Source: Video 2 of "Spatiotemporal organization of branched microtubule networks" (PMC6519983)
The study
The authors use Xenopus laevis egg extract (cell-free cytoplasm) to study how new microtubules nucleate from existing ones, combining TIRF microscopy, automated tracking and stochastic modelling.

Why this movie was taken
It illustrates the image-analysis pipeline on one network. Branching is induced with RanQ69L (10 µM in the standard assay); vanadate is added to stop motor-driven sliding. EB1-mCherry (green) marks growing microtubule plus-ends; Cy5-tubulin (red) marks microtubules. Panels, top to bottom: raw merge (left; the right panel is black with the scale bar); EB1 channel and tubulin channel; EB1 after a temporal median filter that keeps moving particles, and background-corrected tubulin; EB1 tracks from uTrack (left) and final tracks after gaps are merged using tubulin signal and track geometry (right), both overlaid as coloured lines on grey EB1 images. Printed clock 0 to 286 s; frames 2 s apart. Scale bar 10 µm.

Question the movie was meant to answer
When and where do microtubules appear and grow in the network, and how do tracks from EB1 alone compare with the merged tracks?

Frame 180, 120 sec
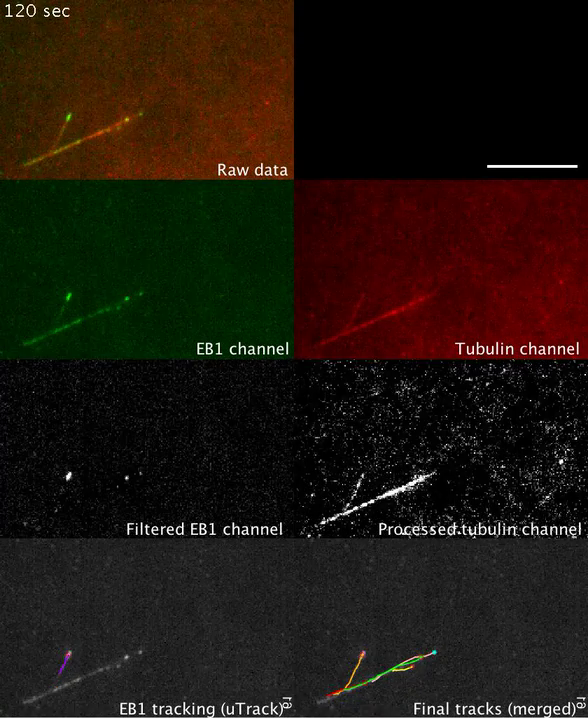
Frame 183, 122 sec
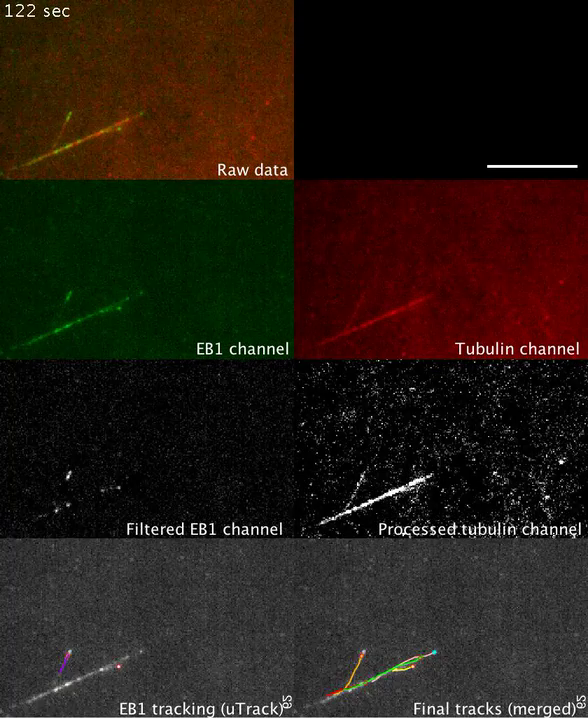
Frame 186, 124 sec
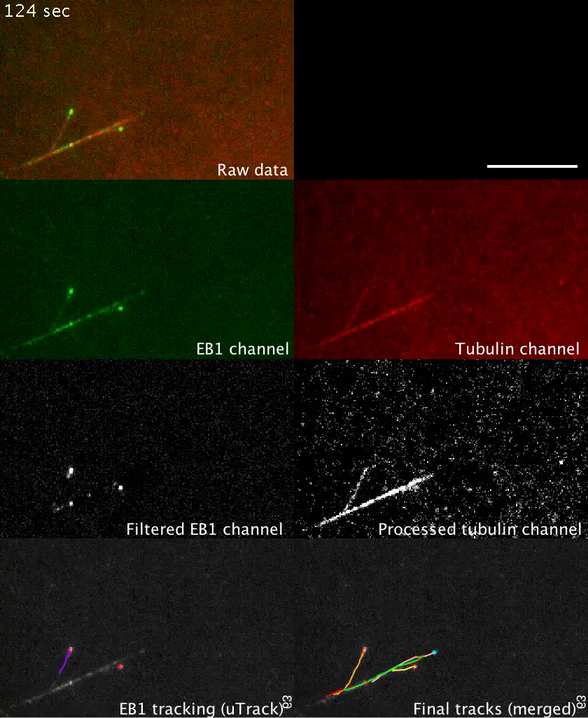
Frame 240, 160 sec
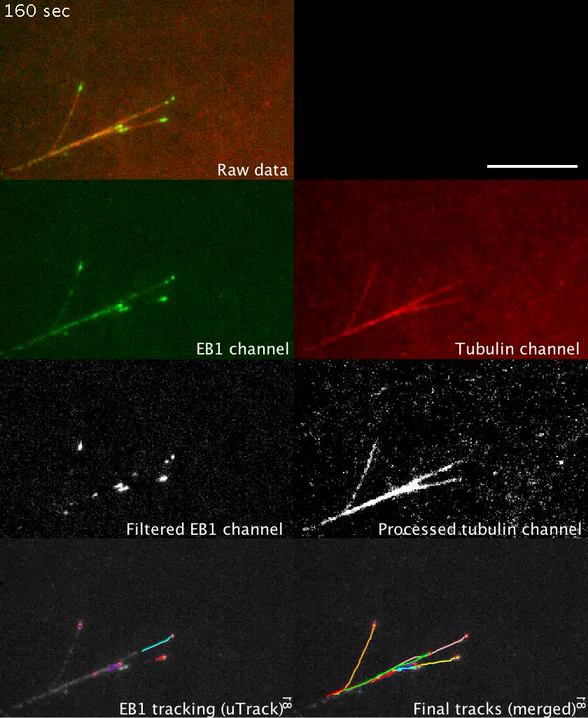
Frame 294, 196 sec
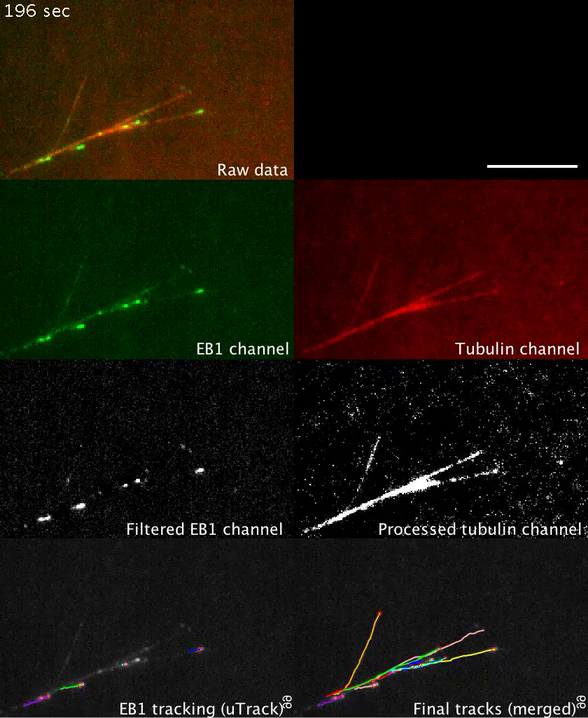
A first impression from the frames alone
Both early branches stay nearly barren along their outer lattice while the mother bundle keeps nucleating. Seen: the steep arm is a tubulin-linked filament by about 100-120 s and the opposite-side arm by about 130-160 s. To 286 s their outer stretches each remain one thin Cy5-tubulin line with an EB1 spot only at the tip, while new EB1 ends keep appearing on the mother bundle and at the steep arm's base. Established: branching factors such as TPX2 load on lattice with a delay, so old lattice is favoured. Inference: outer arm lattice that is 60-120 s old should already compete if age alone sets the probability. The core may hold something arms lack, such as several parallel templates, a retained factor cluster, or lattice damage. Alternatively, a limiting factor may be captured by the dense core. The number of arms is small, so chance is possible.

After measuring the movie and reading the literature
Outer branches bare, but few births were expected
In one network, no new microtubule was seen starting on the outer part of one early side branch, nor on the last 6 µm of another, but these stretches are so short and young that rates published in the same paper predict few births there.

Branching nucleation makes new microtubules on old ones. The first reader saw two early side arms stay bare while the mother bundle kept sprouting, and suggested that lattice age could not explain it. The test that would settle this, an age-matched birth rate per microtubule in the bundle, cannot be run here: its microtubules are not resolved.

The pixels support part of the observation. On the steep arm I count no births beyond 4 µm behind a tip that grows from about 88 to 286 s, and three comet starts at its base, on lattice 119-166 s old. This arm is therefore not barren; it sprouts at its old end. On the opposite arm only the last 6.4 µm is cleanly bare, and it is at most 70 s old, mostly younger than the reader assumed. Four candidate starts at 8.5-12 µm remain unresolved. The bundle carries about 4-5 times the tubulin of one arm.

Is the silence surprising? With the measured tip histories, the paper's sequential rates expect about 1.5 births on the outer zones of both arms, so zero occurs about one time in five. A wider zone gives 2.9 expected, P=0.06. Several numbers cut against a pure age account. A constant rate predicts the outer zones equally well (1.56), and the wider zone slightly better (2.3, P=0.10). Lattice at 4-8 µm on the steep arm should have given 1.3 births and gave none, while the base gave more than modelled. So the arms are compatible with age plus chance but do not prove age. Two arms picked because they looked bare cannot show a core-specific factor either.

Two of three other experimental movies opened show bare outer branches, one by eye and one in a single measured arm; the third was not measured. In Video 8, one late arm carries about half the TPX2 signal of the early mother at matched age and similar tubulin (32.6±5.5 vs 58.7±13.5 at 100-140 s). That favours the reader's limiting-factor alternative, but it is one arm at a later time, about 1.8 standard errors apart. Depletion was not tested.

The source paper already reports the core phenomenon: minus-end bias, plus-end dead zone, the same bias for later branches in simulation, and slow TPX2 loading. I found no arm-versus-bundle comparison in what I read; several supplements, and Fig. 3, were not opened. The reader's mechanism is not supported by present evidence, though not excluded. Deciding it needs births and TPX2 per microtubule against local age on many arms.

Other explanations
1) Limiting soluble factor captured earlier by the core (about 15%). FOR: in Video 8, TPX2 per single microtubule at matched age is about half on 1 late arm compared with 1 early mother: 36.5±8.9 vs 22.1±4.0 at 60-100 s and 58.7±13.5 vs 32.6±5.5 at 100-140 s; pre-arrival baseline about 6 in both; tubulin similar; same direction in 3 of 3 position bins. AGAINST: one arm, later clock time, about 1.8 s.e., compressed 8-bit video, possible bleaching (background falls only from about 31 to 26) or height differences; soluble TPX2 was not measured. 2) Core-specific memory, lattice damage or a retained cluster (about 5%): untested; no measurement requires it, and the arm's own base nucleates. 3) Out-of-focus arm or missed comets (about 10%): the steep tip comet is dim or absent at times (about 191-205 s), so short-lived outer births could be missed; base births and the tip are otherwise detected. 4) Daughters growing along the arm: branch angles centre on 0°, but moving comets should then show; none do beyond 4 µm on the steep arm. Not excluded for 9-17.8 µm of the opposite arm.

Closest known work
PMC6519983 (source, opened) is the nearest: old-lattice bias, plus-end dead zone, sequential kinetics, slow TPX2 loading. What differs here is only the count on two arms of this network and the single age-matched arm-versus-mother TPX2 comparison. PMC6959270 (opened, keyword passages): TPX2 associates with the growing network and co-condenses with tubulin on microtubules; no arm-versus-core comparison in those passages. PMC6959992 and PMC6959987 (abstracts in search results, not opened): purified branching reconstitutions; their branch-position data were not checked.

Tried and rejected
Automated comet linking over-fragmented (65 moving segments, some restarts after a pause), so no bundle birth rate was taken from it; only flagged arm starts were checked against kymographs. The steep-arm tubulin value at 4-8 µm after 270 s is corrupted by neighbouring daughters in its background strips. An apparent birth on the daughter beside the steep arm at about 270 s (8.2 µm) lies where an earlier comet stopped at about 250 s, so it is probably a restart. Some sequential-model runs in Video 4 show sub-branched arms, so the model does not predict bare arms every time.

